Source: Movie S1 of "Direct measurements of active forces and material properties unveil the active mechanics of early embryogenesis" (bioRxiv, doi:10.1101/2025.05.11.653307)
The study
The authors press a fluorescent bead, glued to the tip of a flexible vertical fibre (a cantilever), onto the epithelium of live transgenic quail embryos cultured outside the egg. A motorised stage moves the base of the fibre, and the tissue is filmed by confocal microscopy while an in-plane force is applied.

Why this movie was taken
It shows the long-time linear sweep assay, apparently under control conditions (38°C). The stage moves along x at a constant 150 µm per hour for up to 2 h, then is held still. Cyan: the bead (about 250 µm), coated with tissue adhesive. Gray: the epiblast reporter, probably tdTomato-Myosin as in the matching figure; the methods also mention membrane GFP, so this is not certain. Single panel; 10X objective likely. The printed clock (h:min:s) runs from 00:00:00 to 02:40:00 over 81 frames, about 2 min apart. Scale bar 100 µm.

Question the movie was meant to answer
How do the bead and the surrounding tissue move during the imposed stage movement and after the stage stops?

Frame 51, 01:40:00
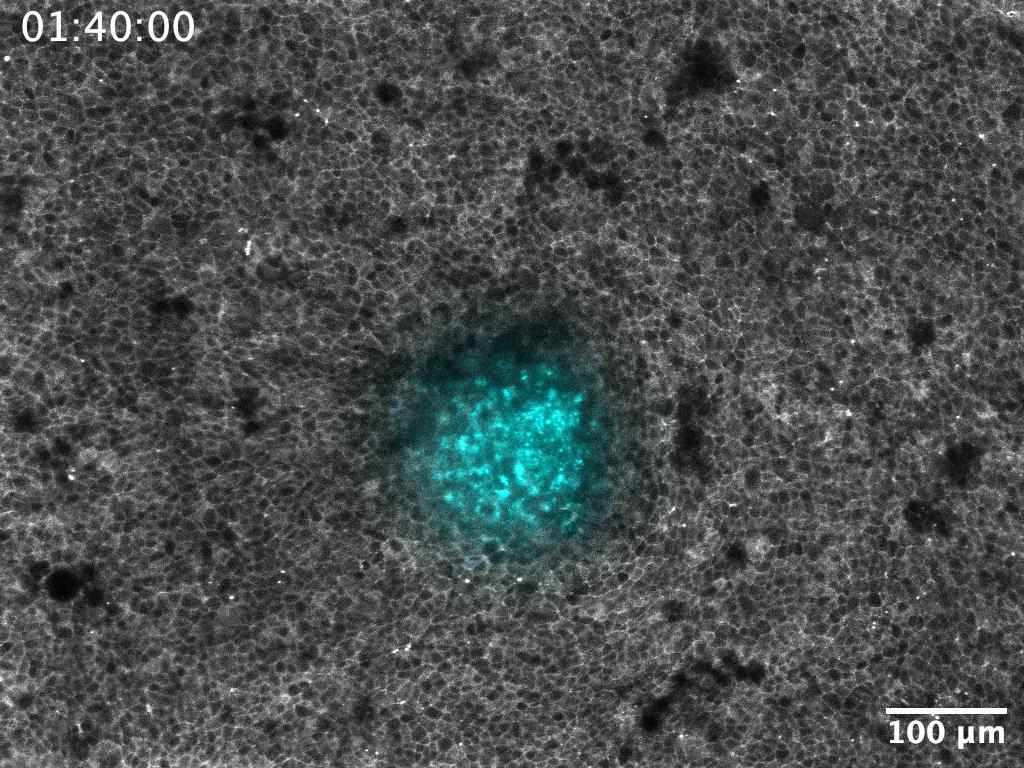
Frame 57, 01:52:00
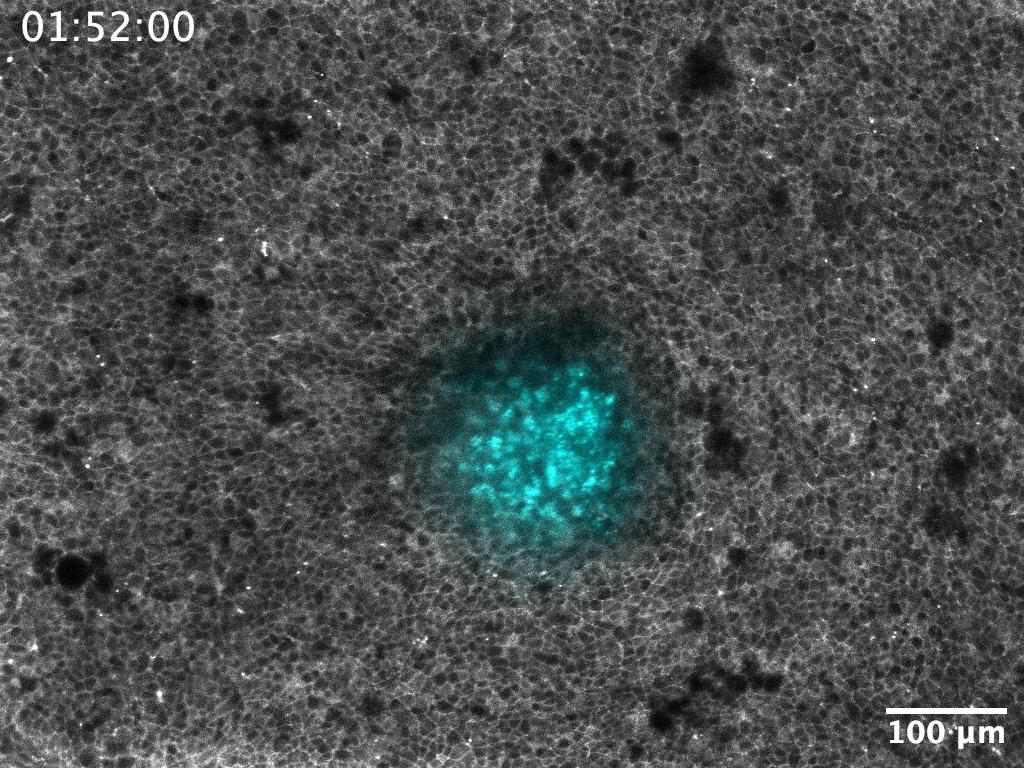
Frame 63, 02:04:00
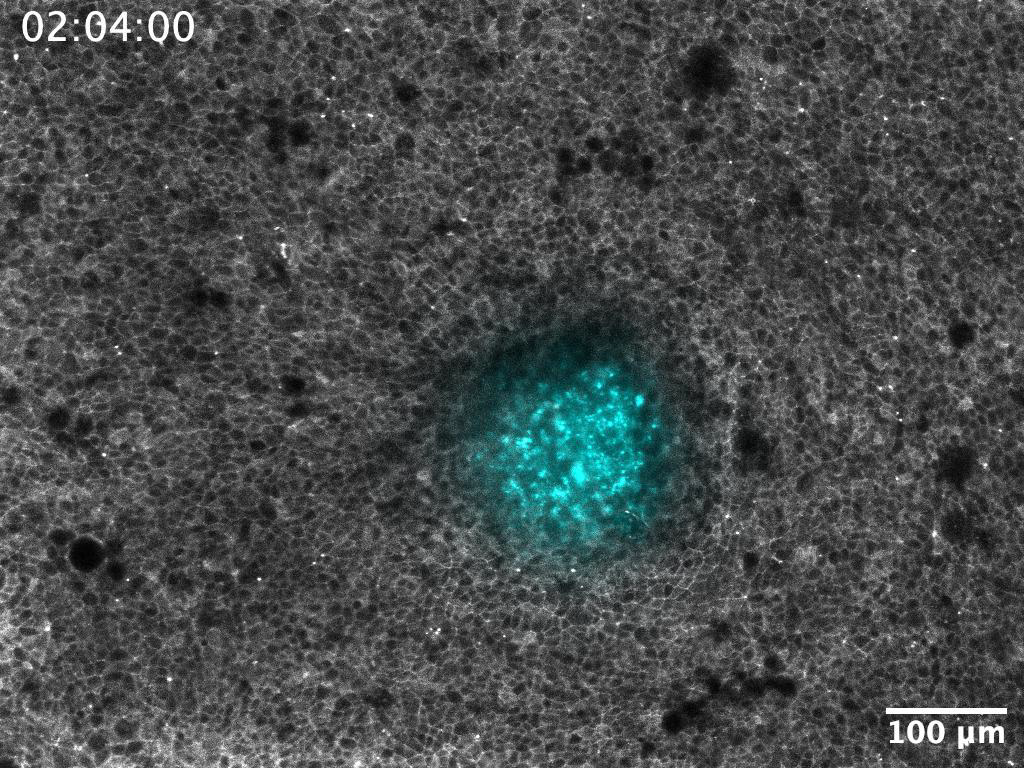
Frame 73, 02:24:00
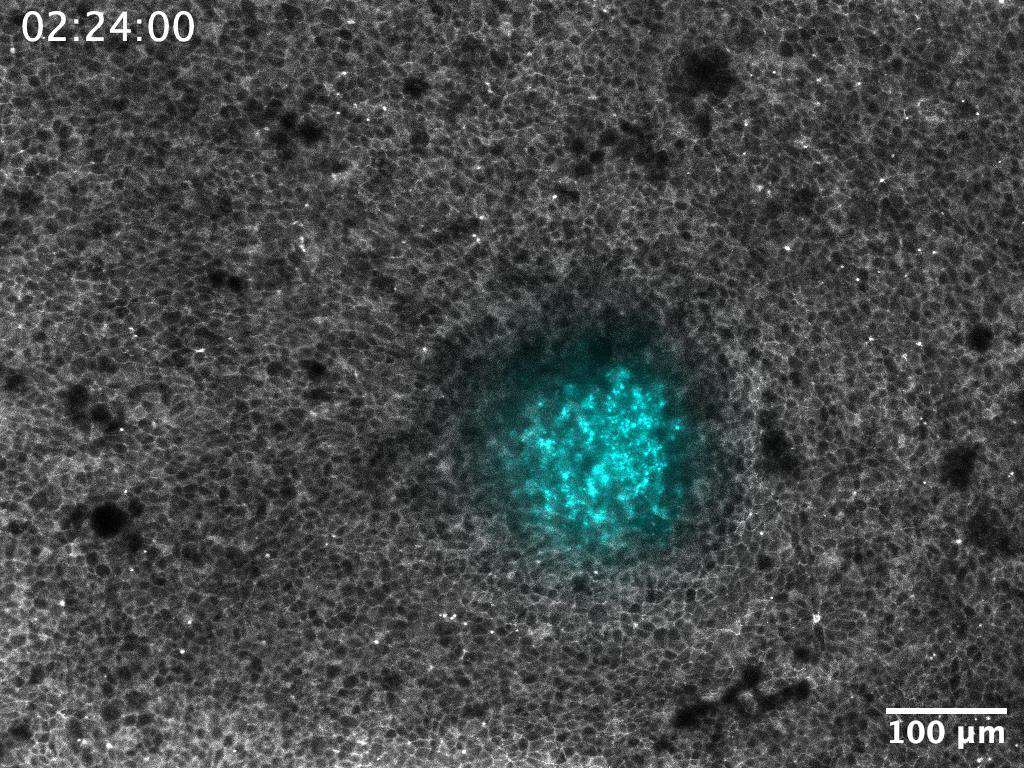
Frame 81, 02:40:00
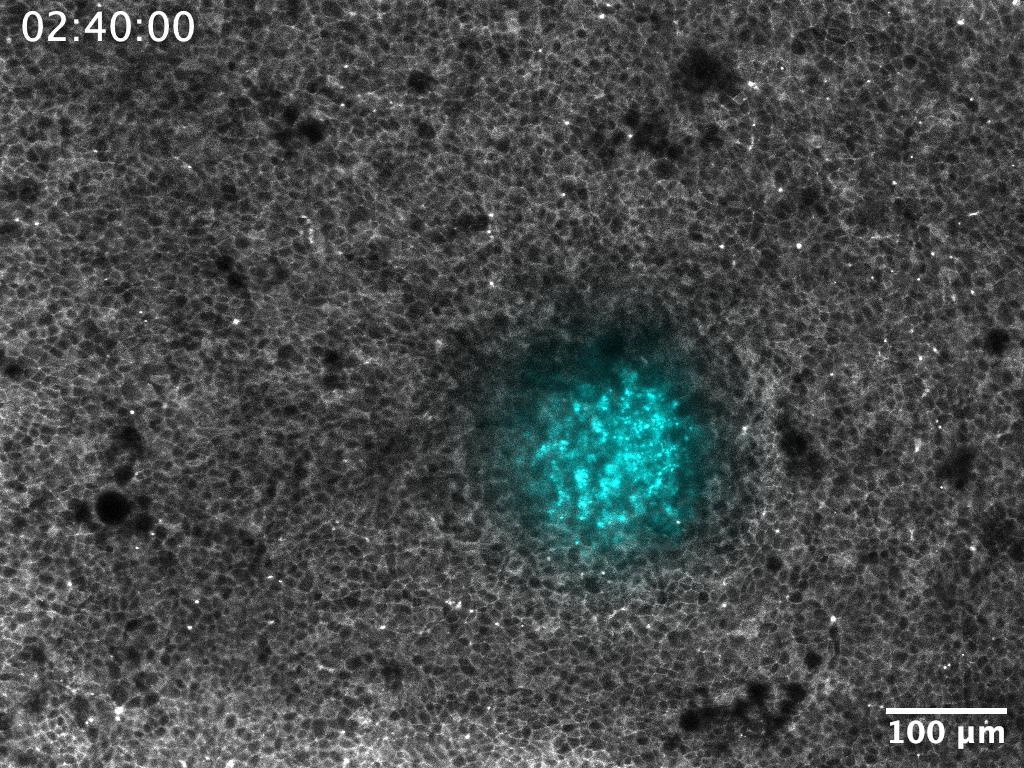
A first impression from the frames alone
At the same nominal fibre bend, the sheet yields about half as fast after the stop as during loading. Seen (bead tracking in the notes): at a nominal lag near 105-110 µm the bead moves about 140 µm/h just before 02:00 but about 70 µm/h by 02:04. Near 70-80 µm lag it moves about 90-100 µm/h during loading but only about 35-55 µm/h after the stop. A sheet with only viscous drag would have one speed per force, so the notes' reading that it 'mainly flows' is incomplete. Inference: elasticity in series with the flow would do this, because after the stop the tissue spring shortens as force falls and cancels part of the creep. A rough Maxwell estimate from the late speeds gives tissue and fibre of comparable stiffness. It would hide a recoil of several tens of µm, the same order as the one-third springback in the sister force-control movie. That estimate overpredicts the early speed, so slack, a late start or tissue softening is also needed. Alternatives: wrong stage timing, or hardening after the stop.

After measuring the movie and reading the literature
Tissue spring slows the bead after stage stop
In one embryo, when the stage stops the bead slows within minutes to about half its speed although the fibre is still almost equally bent, as expected if the sheet stores stretch like a spring while it flows; the paper already plots and fits this.

In this one embryo the sheet does move more slowly after the stage stops than it did at the same fibre bend during loading. The same comparison cannot be run in the other movies, because force was not available there. Tracked by its centre, the bead lags the stage by at most 92 µm, not 105-110, in agreement with the paper's curve. In the twelve minutes after the stop the bend is 91% of its earlier value but bead speed is 49%. Speed is lower in four of four bands of equal bend, although the highest band rests on one time step.

Elasticity in series with flow explains this well. The drop takes a few minutes and coincides with force beginning to fall, when a stretched tissue spring would start to shorten. A two-number Maxwell model trained only on the loading phase predicts the holding phase to within 4 µm for four of four choices of reference tissue; a purely viscous sheet misses by 46-58 µm. A simulated viscous sheet with the measured background slows only to 78%, and the same fit correctly reports it as much stiffer. The tissue comes out two to three times stiffer than the fibre. Recoil is seen openly in Movie S2, where the bead springs back by a third.

Some measurements went the other way. A simpler velocity regression trained on loading predicted the hold poorly. Raw bead motion, without background removal, favours some hardening or an extra spring. My relaxation times of 31-52 min are mostly longer than the published ones. In Movie S3, three of four embryos slow after the stop, but the 21°C embryo does not, and the control's timing does not fit a stop at 120 min.

One part of the first reading should be dropped. Slow early movement does not require slack, a late start or softening: the surrounding tissue first moved against the pull, at about -23 µm/h, and later reversed. That this is the embryo's own flow is inference. The cellular source of the spring is untested.

The finding is not new. Fig. 1g draws it as theory, Fig. 2d-e plot it for this assay, and Fig. 2g fits both phases. The text calls the rheology Maxwell-like and reports six or seven embryos; Fig. 3 adds release to zero force. What remains, a possible slow stress-bearing mode late in the hold, is not required by my fits.

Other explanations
Wrong stage timing: under 0.01; the recorded stage stops at 120 min and 300 µm (Fig. 2d).
Hardening at the stop: about 0.03; freeing viscosity at 120 min returns 0.93-0.99 with no AIC gain in the relative frame. Against me: with raw bead motion it returns 1.26 and improves AIC (141.7 against 148.5), which I attribute to ignored background.
Background flow with a viscous sheet: about 0.03; distant tissue slows from about 62 to 40 µm/h in the first 12 min, but the simulated viscous sheet with that background slows only to 0.78.
Slip at the bead: about 0.02; tissue at 110-150 µm slows with it (125 to 55 µm/h).
Slow or power-law mode added to Maxwell: not excluded; a parallel spring helps raw motion (AIC 127.4 against 148.5) but not relative motion (113.1 against 113.4; 98.1 against 96.2).
Tracking or focus artefact: under 0.01; the published curve agrees.

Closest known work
Nearest: source preprint 10.1101/2025.05.11.653307 (opened): same data, explanation and model. Left as new: only the explicit equal-bend speed ratio and the early counterflow, both derived from what is plotted or modelled there.
PMC3011006 (opened, passages): Xenopus gastrula tissue by micro-aspiration; loading and release fitted by linear power-law viscoelasticity, no mechanical feedback found. Different tissue, minutes.
PMC7029884 (opened, passages): suspended MDCK monolayers; one fractional model predicts relaxation, ramp and creep, with a stress plateau. Seconds to minutes, not an embryo.
PMC10259510 (opened, passages): cantilever force and loading in chick embryos; no stage-stop speed-force test found in those passages.

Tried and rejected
Speckle bead tracker (lag 107 µm) rejected for the centroid, which matches Fig. 2d,e. Pure viscosity, hardening at the stop and a parallel spring fitted and not needed once background is removed. Velocity-regression Maxwell trained on loading did poorly (raw 80-120 against 29-92 µm/h; relative 32-46 against 6-44); replaced by the integrated fit, which is less sensitive to noise. Stiffness is stable when 20-min blocks are left out (2.68-2.78 far, 2.52-2.72 ring) but varies from 2.2 to 3.3 between references. Absolute lags in Movie S3 discarded; single-step velocities at 30°C and 21°C are noisy late (for example 119 then -40 µm/h).

